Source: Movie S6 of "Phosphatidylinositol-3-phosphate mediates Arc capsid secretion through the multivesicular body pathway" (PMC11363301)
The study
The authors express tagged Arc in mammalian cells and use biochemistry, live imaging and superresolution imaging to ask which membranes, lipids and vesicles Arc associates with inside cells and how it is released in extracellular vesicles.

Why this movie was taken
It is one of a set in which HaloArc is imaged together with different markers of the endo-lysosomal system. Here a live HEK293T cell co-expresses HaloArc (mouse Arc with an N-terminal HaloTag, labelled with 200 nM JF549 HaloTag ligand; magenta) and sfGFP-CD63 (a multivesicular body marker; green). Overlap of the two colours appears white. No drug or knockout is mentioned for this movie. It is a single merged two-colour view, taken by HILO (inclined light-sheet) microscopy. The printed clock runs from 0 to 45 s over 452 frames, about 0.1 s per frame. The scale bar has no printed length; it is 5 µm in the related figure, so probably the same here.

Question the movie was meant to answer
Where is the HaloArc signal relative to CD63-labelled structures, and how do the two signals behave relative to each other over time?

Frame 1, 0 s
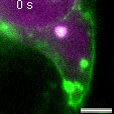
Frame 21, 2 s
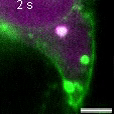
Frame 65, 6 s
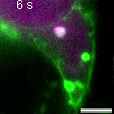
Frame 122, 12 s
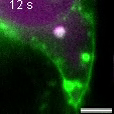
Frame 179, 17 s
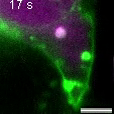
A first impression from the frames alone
Neighbouring CD63 compartments are strikingly unequal in Arc content. Seen: one CD63 endosome keeps concentrated HaloArc for 45 s, while a bright, similarly shaped body a few micrometres away and the whole tip cluster gain none visibly. The background asks about co-localisation but does not predict such an all-or-none pattern within one cytoplasm. Inference: Arc capture may be a rare or cooperative event (an assembly seeded once), or may depend on endosome lipid composition or age. A degradative endosome that accumulates HaloTag-dye fragments is a less interesting alternative.

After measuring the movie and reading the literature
Arc fills one CD63 body, not its neighbour
In the one cell filmed, one rounded CD63-marked compartment is packed with the virus-like protein Arc while an equally bright CD63 body a few micrometres away holds at least several-fold less; this is real in the movie but cannot show why, or whether loading is all-or-none.

The test that would settle the first reader's explanation, Arc scored in every CD63 body of many cells, cannot be run here. There is one CD63 movie of one cell, with one pair of rounded bodies, so what follows supports the picture but not a mechanism.

The picture is sound. The body beside the nucleus has a red core of about 244 of 255 against 69 around it; the edge body is brighter in CD63, yet its red core is about 59 against 28. Their red values do not overlap in any of 452 frames, and the edge body gains none. Their red-to-green ratios differ about 8- to 14-fold.

'None' is too strong. The edge body keeps a red excess of about 20 at its core and 33 in a ring. Simulated video colour subsampling produces only about 10 in the ring and nothing in the core. Weak Arc, haze or leakage may supply the rest. The tip cluster is a poor comparison, since little Arc reaches it.

Counting every CD63 peak, 1 of 11-14 is Arc-rich in each time window, with a gap below it. In the one other usable movie, with Rab7 rather than CD63, 1-4 of 22-26 peaks are Arc-rich above a continuous spread. These gaps would suit a switch as well as simple skew, and I report them against my preferred reading. Arc-only spots there show that the loaded body's green is not leaked red.

I infer ordinary variation, because CD63 marks compartments of mixed age and lipid content. Arc's preference for PI3P and the loss of puncta under wortmannin make lipid state plausible. A lysosome trapping HaloTag fragments, or seeded assembly, remains untested.

The paper pictures this cell in Fig. 4B(i), Arc-poor bodies included, and I found no comment on them. It reports that 81% of Arc clusters overlap CD63, not how many CD63 bodies hold Arc. Its strip shows Arc fading from the loaded body by 100 s while CD63 stays.

Cargo in only some MVBs is known for EGFR. For HIV Gag, about 6% of late endosomes looked positive by imaging but more than 90% by flow cytometry, a warning against reading a visible gap as all-or-none.

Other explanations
1. Seeded, cooperative (switch-like) assembly, about 10%. For: the gap in ratios (1 of 11-14 CD63 peaks) and a shared cytoplasmic pool. Against: Fig. S6F is broad and skewed with no clear single loaded state, but it omits Arc-negative bodies and cannot exclude a switch. No loading event is seen in 45 s.
2. P is a degradative compartment or aggregate holding HaloTag-dye fragments, about 15%. For: P is large and bright; HaloTag is stable in lysosomes (background knowledge). Against: nothing decisive. P's persisting green does not settle it, since sfGFP tolerates some acid; the HaloTag-alone control was not done with CD63.
3. Artefact (clipping, compression, leakage, registration), about 3% for the inequality. B and P are in the same frames with opposite ratios; compression explains only part of B's ring.
4. B belongs to an Arc-poor neighbour, about 2%: it touches Arc-containing cytoplasm and lies inside the authors' outline. This is more open for the tip.
5. Bleaching or focus: cannot explain B, Arc-poor from frame 1. An earlier loss of Arc from B, before filming, is not excluded.

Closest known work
PMC11363301 (source, opened): same cell and contrast pictured, not quantified per CD63 body.
Nearest principle: PMC4490399 (passages opened): stress-internalised EGFR sits in a subset of LBPA-rich MVBs distinct from those with EGF-stimulated EGFR. Same: cargo confined to some MVBs. Differs: a receptor and a stress stimulus.
Nearest protein type: PMC11607699 (passages opened): about 6% of live dye-labelled late endosomes/lysosomes colocalise with HIV-1 Gag, yet flow cytometry found Gag on more than 90%. Differs: macrophages, Gag.
PMC10891346 (passages opened): Gag puncta partially colocalise with CD63.
PMC4253088 (search abstract only): ILV subpopulations in HeLa cells.
Left as new: only a measured Arc contrast between two CD63 bodies in one cell.

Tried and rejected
Red leaking into green as the source of P's CD63: rejected by Arc-only spots in S7. Compression as the full cause of B's red: rejected, it gives about +10 of the +33 ring and none of the +20 core. S3 and S5 ratios for bimodality: not usable. S9 saturated green as a leakage control: not usable, red 77-170 there. P's red over time: not usable, core clipped. Tip cluster as a matched control: downgraded. Test of bimodality by counting peaks in the main movie and S7: run, inconclusive.

